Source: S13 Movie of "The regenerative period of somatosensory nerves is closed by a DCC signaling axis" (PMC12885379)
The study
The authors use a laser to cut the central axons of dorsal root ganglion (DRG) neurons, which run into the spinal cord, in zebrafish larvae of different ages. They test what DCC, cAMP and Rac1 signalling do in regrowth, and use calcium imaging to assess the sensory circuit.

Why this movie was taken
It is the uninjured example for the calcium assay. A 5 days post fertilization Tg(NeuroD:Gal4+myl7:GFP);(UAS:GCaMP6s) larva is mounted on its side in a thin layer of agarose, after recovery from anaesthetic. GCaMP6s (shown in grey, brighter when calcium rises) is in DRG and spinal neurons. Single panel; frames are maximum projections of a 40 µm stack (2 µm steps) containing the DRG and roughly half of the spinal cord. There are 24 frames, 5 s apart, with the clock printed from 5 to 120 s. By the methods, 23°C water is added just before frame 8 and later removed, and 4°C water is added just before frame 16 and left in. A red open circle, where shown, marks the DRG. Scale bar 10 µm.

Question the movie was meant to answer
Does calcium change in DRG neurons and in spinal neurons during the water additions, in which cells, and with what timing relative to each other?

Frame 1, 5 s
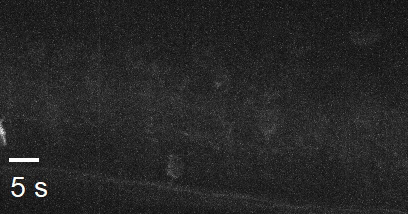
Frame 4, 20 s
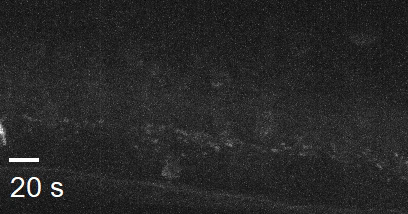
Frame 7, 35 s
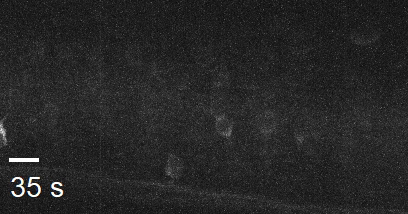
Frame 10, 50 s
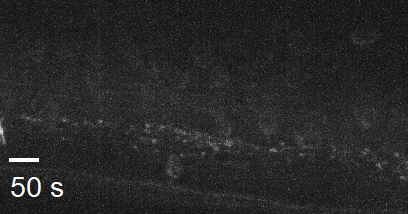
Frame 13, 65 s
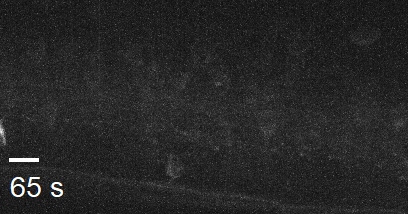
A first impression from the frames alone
The ventral soma and the longitudinal beaded axons take turns. Seen: the ventral soma is bright at 10 s (fading at 15 s), 30-35 s and 55 s, and in those frames the row is dark or near rest. The row is bright at 20, 40-50 and 60 s, when the soma is not clearly lit. Several switches in a row, both before and after the 23°C water, are more orderly than the notes' remark that the soma fires when the row is dark. Inference: two network states may alternate, for example descending motor drive and a cell that is inhibited during it and released or rebounding afterwards. There are few cycles, 5 s sampling could alias faster rhythms, and a small movement that brings one structure in and the other out is an alternative, although cord somata hold their positions.

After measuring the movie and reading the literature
A spinal cell and an axon bundle alternate
In one zebrafish larva, before the cold stimulus, a ventral spinal cell and a beaded bundle of long axons were never bright in the same 5-second frame (0 of 5 frames shared), but with only three bursts of each this could be chance.

The observation is real, but the coupling behind it is unproved. In the 75 s before cold water, a ventral spinal soma (A) is bright in frames 2, 3, 6, 7 and, weakly, 11. A beaded row of long axons is bright in frames 4, 8, 9, 10 and 12. They share 0 of 5 frames. Because they overlap in projection, I measured the part of A that the row does not cross and fitted both templates together: A's weight is near zero in all five row frames and the row's near zero in all five A frames. A blind peak search gave the same sets. A constant soma, the DRG and the skin line keep their brightness, so a focus swap is unlikely, though an edge structure that dims in some row frames is unexplained.

With three episodes of each, zero overlap has a probability of about 0.08-0.10 over the whole record, also after allowing for the choice of cell; it falls to 0.01-0.02 only in the window the first reader chose. Two details favour coupling, both noticed afterwards: 3 of 3 A episodes end in the frame before the row starts, and the flickering somata as a group are active in 1 of 5 row frames against 8 of 10 others. They are leads, not tests.

Two network states fit poorly. Soma B usually goes with A but is also bright with the row in frame 10, and two other cells fire together on a third schedule, frames 5, 13 and 14.

What the row is remains open. The larva was awake, and the tissue shifts about 1 µm in frame 4. A first measurement suggested movement in three of five row frames, but it included row beads; without them only frame 4 moved. That movement did not create the row is supported by the other four frames. That the row carries motor commands is inference, at about even odds or less.

The paper traces somata and does not report the row or the alternation in the text, Fig 7 or reviewer response searched. None of three injured-animal movies shows such a row before cold, so repetition was not testable. Spinal cells silenced in particular motor states and ventral cells active at rest are known. What would decide it is fast single-plane imaging with a motor-nerve recording, over many bouts and several larvae.

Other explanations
1. Two reciprocal network states, A inhibited during the row (about 20-25%). For: 0 of 5 shared frames; 3 of 3 A episodes end as the row starts; somata as a group are active in 1 of 5 row frames (both post hoc). Against: whole-record p about 0.09; neighbour soma B, which goes with A (r 0.79), is also bright with the row in 1 of its 3 frames (frame 10, weight 0.41); cells D and E fire together (r 0.94) on a third schedule, frames 5, 13, 14. That is at least three patterns, not two.
2. Movement or focus swaps one structure for the other (about 7%). For: frame 4 moved; a bright structure at the left edge dims in frames 5, 8, 9 and 12, and is brighter in A frames on average (69.9 against 64.6, p 0.095), which I cannot explain. Against: C, DRG and skin keep their brightness; 4 of 5 row frames shift by 0.5 px or less; the same beads return over some 400 px. Raw stacks unavailable.
3. Masking of A by the row: under 3%; a maximum projection only adds, and A's upper half lies off the row.
4. Water additions drive the whole sequence: under 10%; two of three A episodes and one of three row episodes precede 23°C water.
5. A is a CSF-contacting cell active at rest (about 15%, a possible identity for A rather than an alternative to the above): no marker, and NeuroD expression not checked.

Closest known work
Nearest opened: PMC6531463 (by keyword). V1 neurons silence slow-type motor neurons and interneurons in larval zebrafish during strong, fast swimming. Same: spinal cells silent while other motor elements are active. Differs: electrophysiology within swims, identified cells, no long axon row, no activity at rest. What is left as new: a ventral soma and a longitudinal axon row that share 0 of 5 frames at rest, in one larva, unproved as coupling.
PMC6143598 (opened by keyword): ventral CSF-contacting neurons have spontaneous calcium activity in paralysed 24-30 hpf embryos, dependent on Pkd2l1. Same: spontaneous ventral spinal somata without movement. Differs: age, paralysis, no link to axon activity.
PMC4786674 (opened by keyword): CSF-contacting neurons respond to bending; ventral cells mostly silent in active bends. Differs: no alternation.
PMC12119039 (opened by keyword): reticulospinal lines; context only.
PMC13588332 (opened by keyword): mouse DRG cold responses; not relevant to the row.
Not opened, search listing only: PMC7618495, PMC8970435.
None of the papers I found describes this soma-row alternation.

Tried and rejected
- Movement in three of five row frames: rejected. Row beads lay in the DRG box; with them excluded only frame 4 moved.
- Row light leaking into the soma box: upper-half and joint-template measures used; exclusion held.
- Duplicate frames: none.
- Drift and focus: static structures unchanged; the edge structure dims in some row frames and is unexplained.
- Lag: correlation +0.62 with the row two frames after A; unplanned, uncorrected.
- 20 s rhythm of row onsets (frames 4, 8, 12): only three onsets and weak row signal in 1 and 13; not claimed.
- Does soma B alternate with the row: no, r about 0 and 1 of 3 frames shared. D/E: 0 of 3 shared, p 0.26, so not informative; frame 13 also has weak row signal.
- The same peak search in S14-S16 finds isolated flickers and motion residues; I saw no row in the frames. It detects the row in S13.

